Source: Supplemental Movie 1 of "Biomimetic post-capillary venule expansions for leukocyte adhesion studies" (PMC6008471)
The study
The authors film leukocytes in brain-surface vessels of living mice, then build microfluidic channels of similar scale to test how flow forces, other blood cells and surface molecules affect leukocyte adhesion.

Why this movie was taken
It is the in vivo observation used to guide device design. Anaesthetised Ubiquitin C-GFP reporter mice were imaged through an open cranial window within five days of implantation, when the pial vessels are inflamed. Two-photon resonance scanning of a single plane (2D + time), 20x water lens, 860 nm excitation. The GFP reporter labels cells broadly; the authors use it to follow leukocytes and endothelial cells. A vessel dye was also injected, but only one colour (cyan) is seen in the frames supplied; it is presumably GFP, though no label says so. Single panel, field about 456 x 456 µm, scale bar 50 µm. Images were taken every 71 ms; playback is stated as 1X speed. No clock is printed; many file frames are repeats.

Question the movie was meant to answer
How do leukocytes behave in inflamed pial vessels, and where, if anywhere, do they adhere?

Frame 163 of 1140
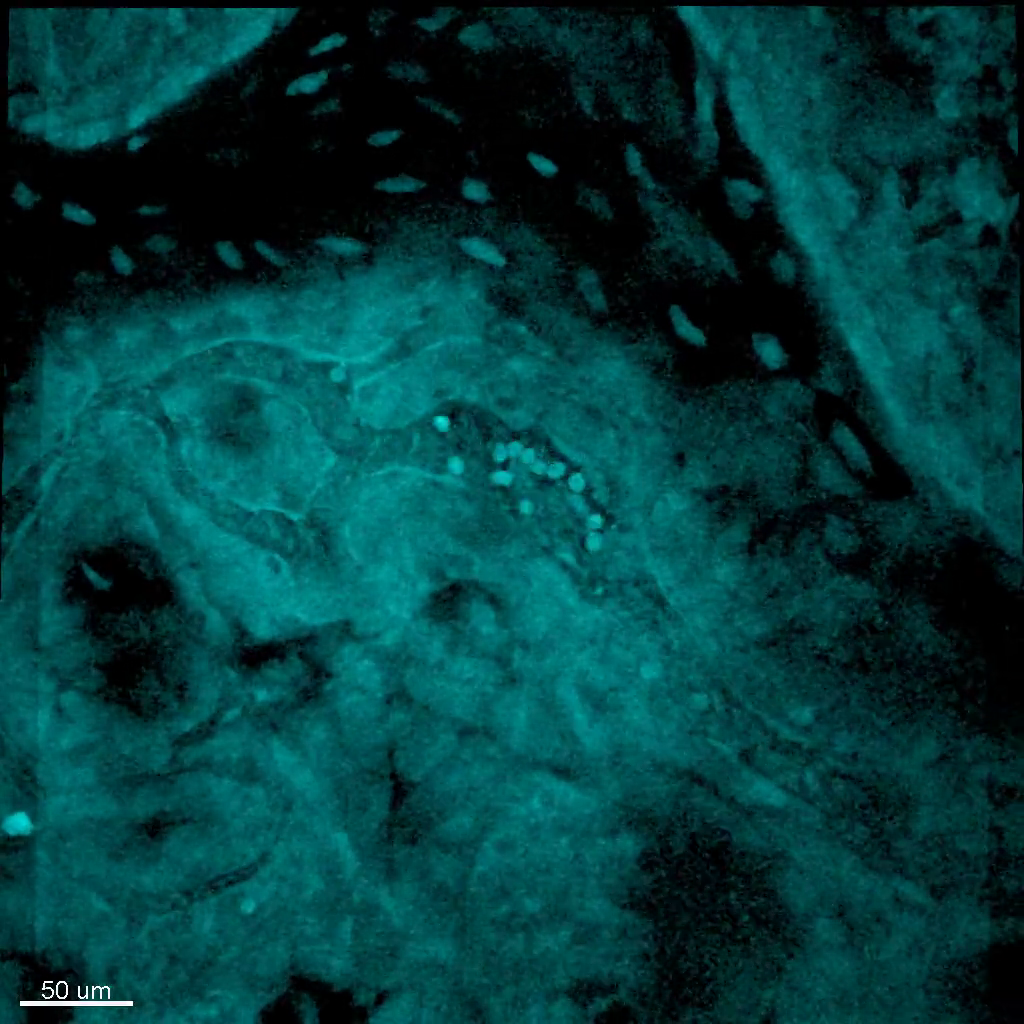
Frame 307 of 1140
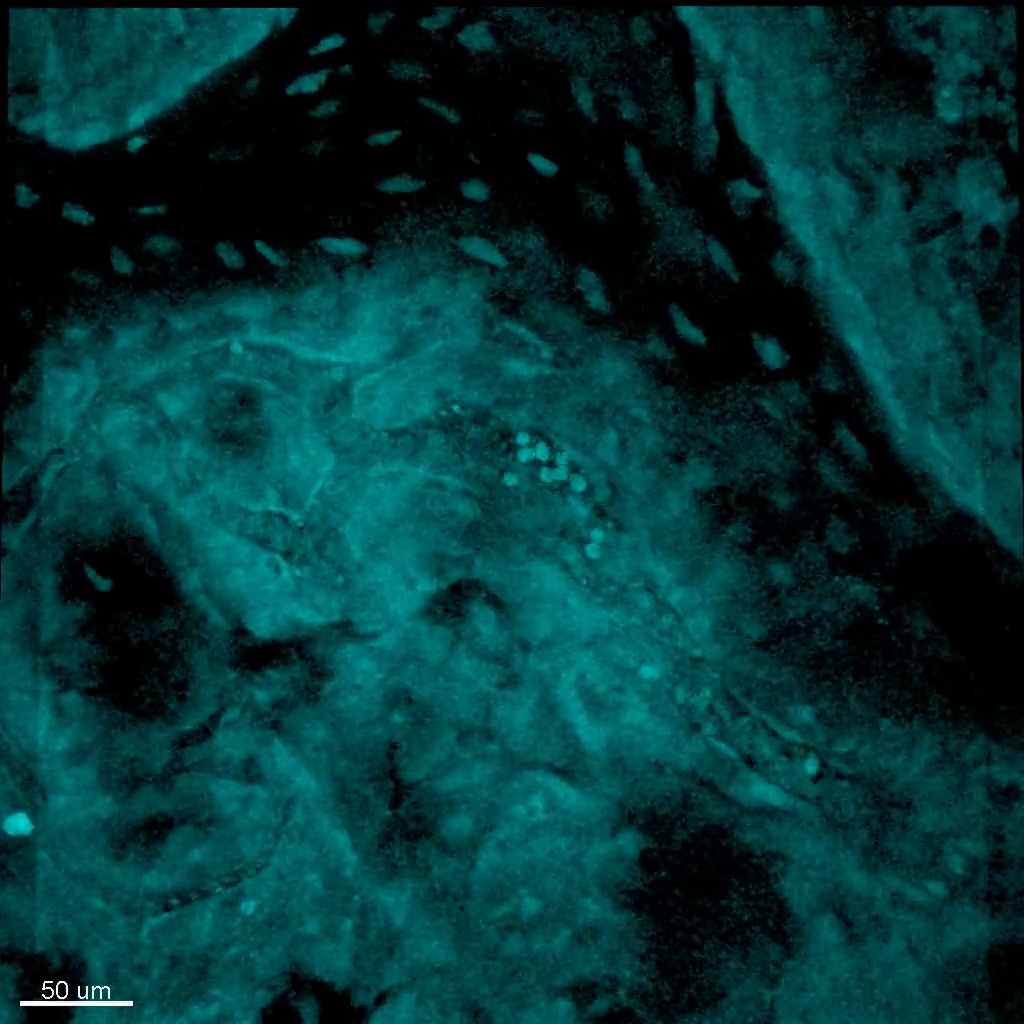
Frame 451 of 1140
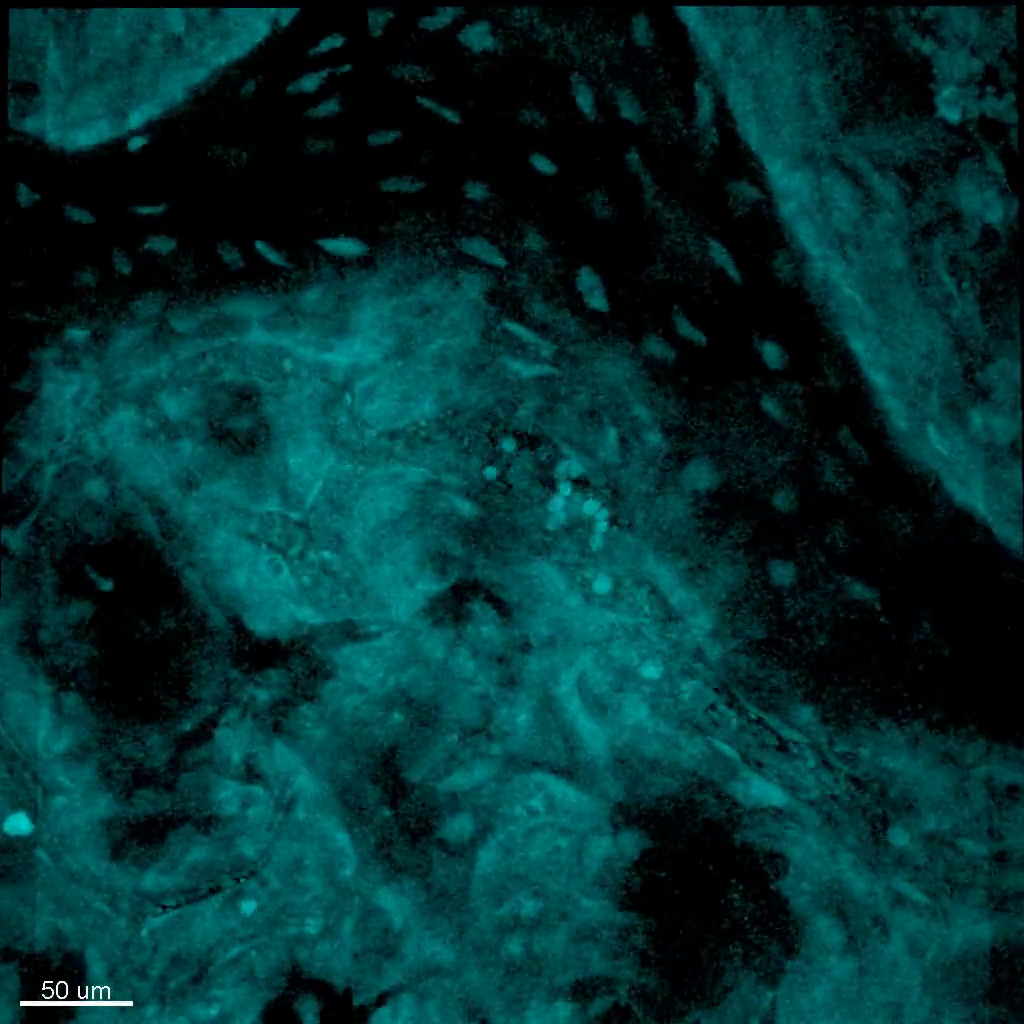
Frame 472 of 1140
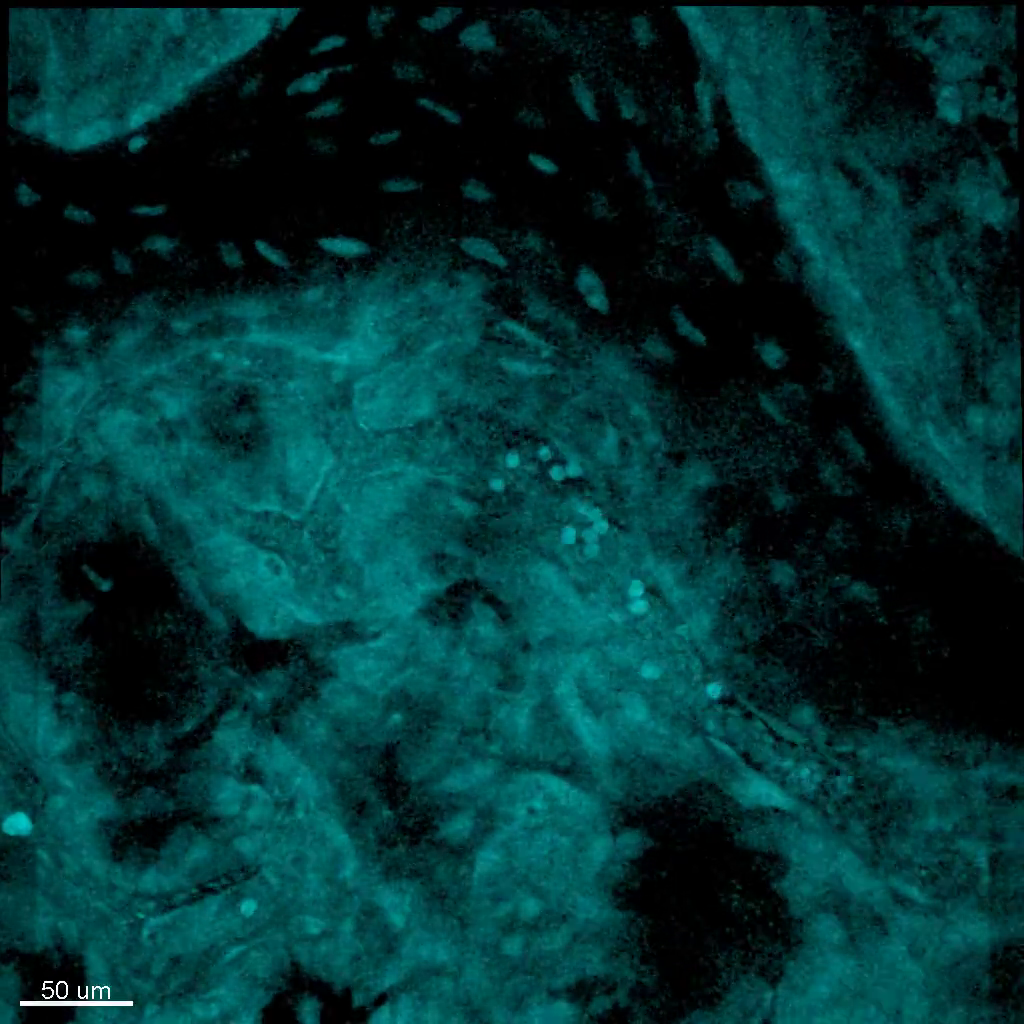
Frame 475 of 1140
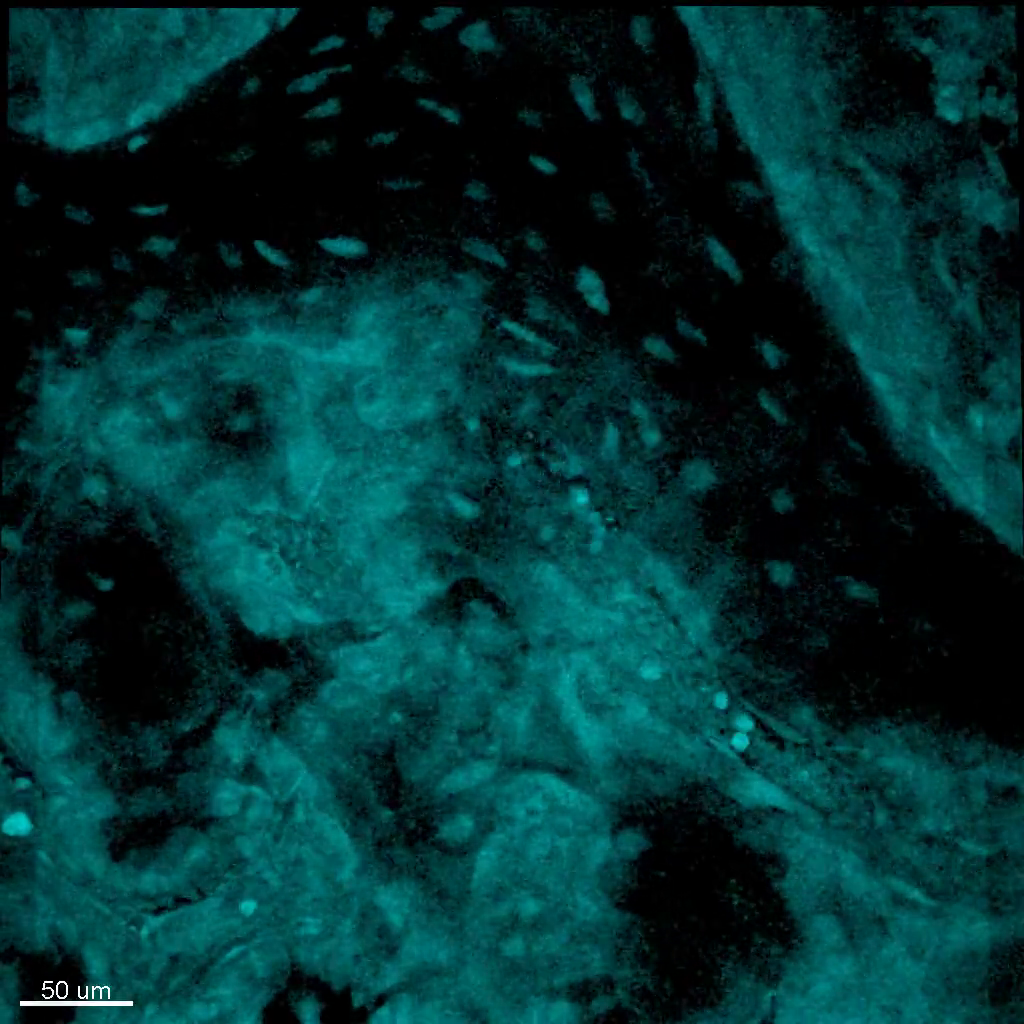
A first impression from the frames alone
A persistent dark strip lines the capture wall. A narrow, nearly signal-free band follows the outer wall in many sharp images (for example 98, 228, 650, 683, 943, 975, 1021). Held cells sit along or at the end of it, and at 1084 dark space surrounds the cells near the mouth. The rest of the lumen is grey and granular. The strip may be a plasma layer depleted of red cells, persisting as a streamline from one feeder. That would change how leukocytes are pushed to this wall: fewer red cells to press them on, but slower near-wall flow. A gap outside the endothelium, or a vessel edge shadowing the light, are alternatives. The notes do not explain it.

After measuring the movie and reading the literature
Probable red-cell-poor layer along a widening vessel wall
In one inflamed mouse brain-surface vessel, a dark, flickering band about 6 micrometres wide lies inside the vessel along the wall where it widens, just upstream of where white cells are held; it is most likely plasma with few red cells, but that could not be tested directly.

What cannot be settled comes first. The supplied film has one unlabelled channel, so the decisive test, whether plasma dye fills the dark strip, cannot be run. Nothing here tests whether the strip affects leukocyte capture.

What is seen is firm. A band about 5.8 um wide follows the outer wall of the bend, half as bright as the lumen core or darker, and darker than the tissue outside. Just upstream of the held cells it is present in 114 of 114 five-image blocks. Further upstream it appears in 77% and depends strongly on focal plane.

Is it inside the vessel? Near the held cells, very probably: it flickers 2.3 times as much as adjacent tissue, and leukocytes roll along it. Further upstream the excess is small (12.9 against 10.0). Other dark edges in the same field are static, including the inner wall and the minimum at a third widening, and may be gaps outside the endothelium. Beside the held cells themselves the strip is weak in the averages (0.74-0.96 of core); their position in it rests on single frames.

Is it plasma? In one small vessel, red-cell-sized grey bodies pass in near single file with dark gaps between them, so dark probably means plasma. Brightness skew does not settle this: it is negative there in two of three windows, and in the strip it may reflect the display floor. Whether red cells glow in this mouse I could not confirm.

Where does it arise? A moving dark layer is found at 2 of 3 widenings: 8 of 12 bins at the first, 3 of 7 at the second, none shown at the third. It is absent by the same cut-off from the upper feeder (0 of 12). Local geometry is therefore favoured over that feeder. Yet the lower feeder was not traced, and the bare inner wall shows that widening alone is not enough.

Two null results are discarded because the measure failed on visible cases: leukocyte area missed a plainly held pair, and lagged correlation failed in the moving core.

The source paper reports adhesion at expansions but, in the text, Fig 1 and supplement read, not this layer. The nearest opened work is Jain and Munn, who found leukocyte margination below expansions and pictured a plasma-rich wall zone in channels. Simulations also give cell-depleted zones there. What remains new is a probable one-sided layer beside one holding site in one living vessel: a known kind of effect, and a caution about how red cells press leukocytes onto that wall.

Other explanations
1. Gap outside the endothelium (about 8%): predicts static darkness. Against: SD 21.0 in B and cells seen in the band. For: A is only 12.9 against 10.0; the inner-wall line and the third-widening minimum are static, so some dark edges in this field are such gaps.
2. Shadow or sloping wall entering the focal plane (about 10%): for, A depends strongly on plane (rho -0.88) and the strip deepens after plane changes. Against: flicker in B.
3. Reversed contrast, dark packed red cells in fluorescent plasma (about 8%): against, grey bodies in dark gaps in one small vessel. For: dye channel undocumented; small-vessel skew was negative in two of three windows.
4. Stream inherited from a feeder, as origin of a true plasma layer (about 25% of that case): upper feeder 0 of 12 bins; lower feeder untested.
5. Noise, compression or clipping (<4% as whole cause): seen in medians over 570 kept images, but clipping near black can exaggerate depth.

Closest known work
Nearest opened: PMC2740820 (Jain & Munn 2009, passages): leukocytes marginate best just downstream of sudden expansions as red cells reorganise; a plasma-rich wall zone is pictured in a 50 um channel. Same: expansion, red-cell organisation and leukocytes at the wall. Differs: in vitro.
PMC13029181 (passages): simulated cell-depleted zone just after a sudden expansion, weaker at high hematocrit; no leukocytes; dated 2026, after the film.
PMC5038815 (passages): says expansions have been used to widen cell-free layers; in vivo arteriolar plasma skimming; no leukocyte adhesion in the passages read.
PMC6008471 (source, opened): adhesion at expansions; layer not described in what I read.
PMC4208634, PMC5681636: abstracts only.
Left as new: a probable one-sided layer next to a leukocyte-holding site in one living pial vessel.

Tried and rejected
Leukocyte occupancy against distance from wall: not used. The >150 threshold gives only about 4% at offsets where the kymograph shows a pair held through many images, so it misses visible cells. For what it is worth, it puts cells mostly at the inner border in A and B (0-0.5% inside the strip up to offset 6, peak 4.9% at offset 15 in B).
Strip darkness against leukocyte area (|rho| <=0.14, n=233): uses the same threshold, so this null is uninformative, not evidence of no link.
Flow speed or transport along the strip: lagged correlation <=0.05 in the strip and <=0.1 in the core. It fails in the core, where flow is visible, so it neither shows nor excludes flow in the strip.
First small-vessel line missed the vessel and was redone. Inner-wall layer rejected as lumen. Device margin not measured. No direct red-cell GFP source could be opened.

